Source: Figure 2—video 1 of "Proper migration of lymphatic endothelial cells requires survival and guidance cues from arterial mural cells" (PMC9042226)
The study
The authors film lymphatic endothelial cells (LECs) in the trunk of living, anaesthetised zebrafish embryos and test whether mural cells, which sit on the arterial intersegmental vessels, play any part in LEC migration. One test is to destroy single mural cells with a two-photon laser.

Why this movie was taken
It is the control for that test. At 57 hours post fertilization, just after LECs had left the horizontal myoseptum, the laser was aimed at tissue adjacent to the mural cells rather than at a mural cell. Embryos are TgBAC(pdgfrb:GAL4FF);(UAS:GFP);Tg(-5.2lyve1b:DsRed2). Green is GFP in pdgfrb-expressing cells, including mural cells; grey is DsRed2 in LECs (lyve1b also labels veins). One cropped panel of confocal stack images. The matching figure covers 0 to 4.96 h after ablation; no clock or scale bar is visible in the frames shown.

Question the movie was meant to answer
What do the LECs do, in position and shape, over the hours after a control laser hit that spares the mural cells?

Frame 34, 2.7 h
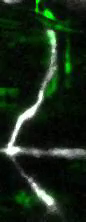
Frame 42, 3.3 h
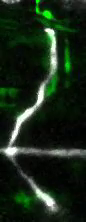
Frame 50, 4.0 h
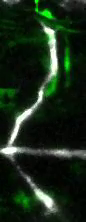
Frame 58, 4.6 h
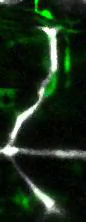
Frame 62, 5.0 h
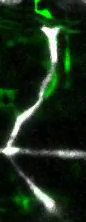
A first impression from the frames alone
A dim band travels toward the LEC front as a bright mass closes up behind the bright tip, possibly one LEC body or a second LEC catching up. Seen: from about 3.1 to 3.3 h the distal segment has two bright parts, a tip with a side foot and a mass behind it, separated by a narrow dim band. The band lies progressively nearer the tip at 3.5, 3.7 and 4.0 h and is gone by 4.2 h, leaving one evenly saturated rod with a fairly sharp rear. Inference: a bulky body is moving up the process behind a pre-formed tip. It could be the nucleus and perinuclear cytoplasm of a stretched leader. It could also be a follower LEC whose front butts against the leader's rear. A travelling gap fits a discrete body better than gradual cytoplasmic filling, so it bears on whether this climb is by one cell or a chain.

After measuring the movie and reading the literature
Lymphatic cell's bulk follows its stalled tip
In one climbing zebrafish lymphatic sprout the thin front reached its target and stalled, and the process behind it then thickened into a rod whose rear moved forward; this is most likely the leading cell's own body catching up, but the movie has no marker to prove it.

The markers that would settle this, for nuclei and for junctions, are absent from the movie, so which cell moves is untested. What follows concerns one sprout.

A lymphatic cell climbing along an artery first sends up a thin process. Here its front reaches the level of the dorsal GFP-positive cells at about 2.7 h and stalls. Between 2.6 and 4.2 h the process behind it gains 78% in DsRed signal and becomes a thick rod.

The first reader saw a dim band travelling to the front ahead of a body. The band is only partly there. The episode rests on about eight distinct images. They show not one band but up to three shallow dips. The pattern shifts toward the tip in three successive steps (3.1-3.6 h), the third weakly, while the lower sprout shows no shift; other steps fit no movement, and dips recur at the same rows.

The arrival of a mass is better supported but not clean. Between 3.76 and 3.92 h the bend loses signal as the distal process gains it. From 3.6 h the rod's sharp rear moves 19 pixels, roughly 11 um, tipward with negligible drift. Against this, the rear had first jumped back by about as much in one interval, and over the whole episode the distal gain is far larger than the proximal loss, which clipping may hide. The rod itself clips from about 3.9 h.

One cell or two? In another embryo with nuclei and the same DsRed reporter, the process extends first and the leading nucleus then runs up it over about 1.2 h, leaving a dim tether, while another nucleus stays behind. A second sprout of that embryo shows the same order by eye. In a third movie a bulky body appears late behind the tip, without visible travel. Yet the nucleus there did not make the process clearly brighter than the part ahead. By analogy, the rod is most likely the leader's nucleus and cell body catching up (about 65%, inferred); a follower or plain cytoplasmic filling remains possible.

For this experiment the paper measures only the sprouting front (Fig 2H), and it separately tracks LEC nuclei (Fig 4I); I found no comment on the lag. Fig 2-figure supplement 2 was not opened. Separate measures of front and nucleus exist for blood-vessel tip cells, and process-first, body-later movement is established in neurons (abstracts). This is probably an ordinary step of migration; its use is as a reminder that tip distance need not give cell-body position.

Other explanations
1. A follower LEC closing on the leader (dim zone = junction), about 15%. For: several nuclei in such sprouts; a dip of up to 45%; the new mass at row 81 at 3.6 h could be a second body. Against: dips hop and come in twos and threes; in video 9 the next nucleus stays behind the bend. No junction marker, so not excluded.
2. Cytoplasm filling without a nucleus, about 15%. For: several minima, forward-moving texture, brightening beyond that seen with nuclear passage in video 9. Against: sharp advancing rear and the 3.76-3.92 h transfer step.
3. Brightness changing in place, depth or saturation: about 5% for the whole event, about 40% for the narrow dim band alone. For: minima recur near rows 37-38 and 50, several steps fit shift 0, the budget is unbalanced, GFP controls rise 18-27%, clipping after 3.9 h. Against: site-specific 78% rise, rear advance of 19 px after 3.6 h with drift no more than 0.3 px/step.

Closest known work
Nearest opened: PMC9042226 (source): Fig 4H/I and Fig 4-videos 9/10 already show and track LEC nuclei climbing the same route. Left as new: only the explicit lag between tip arrival and body arrival, in very few sprouts.
PMC11841990 (opened, passages): leading-edge and nuclear displacement of tip cells measured separately in zebrafish intersegmental vessels; blood, not lymphatic, cells; no catch-up described in the passages read.
PMC6516831 (opened, passages): time-lapses of LEC nuclei, including nEGFP with lyve1b:DsRed2, 32-65 hpf; about Yap1; no catch-up described in the passages read.
PMC7490296 and PMC2440755 (search abstracts only, not opened): neurons extend a leading process and then move the cell body or nucleus; same two-step logic, other cell type.

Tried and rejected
A single travelling minimum: rejected, it hops. A band speed: not claimed, as at most 3 steps shift together and the third fits poorly. Drift as cause: rejected. Axis totals for rows 105-140 in a check: discarded, path tracing failed; box sums in a check replace them. Conservation of DsRed: came out unbalanced, so transfer is supported by one step only. Ablated movie as control: not matched, no long process. The shuffle test on maximum correlation shows only temporal continuity, so only the directional p = 0.03 is reported.

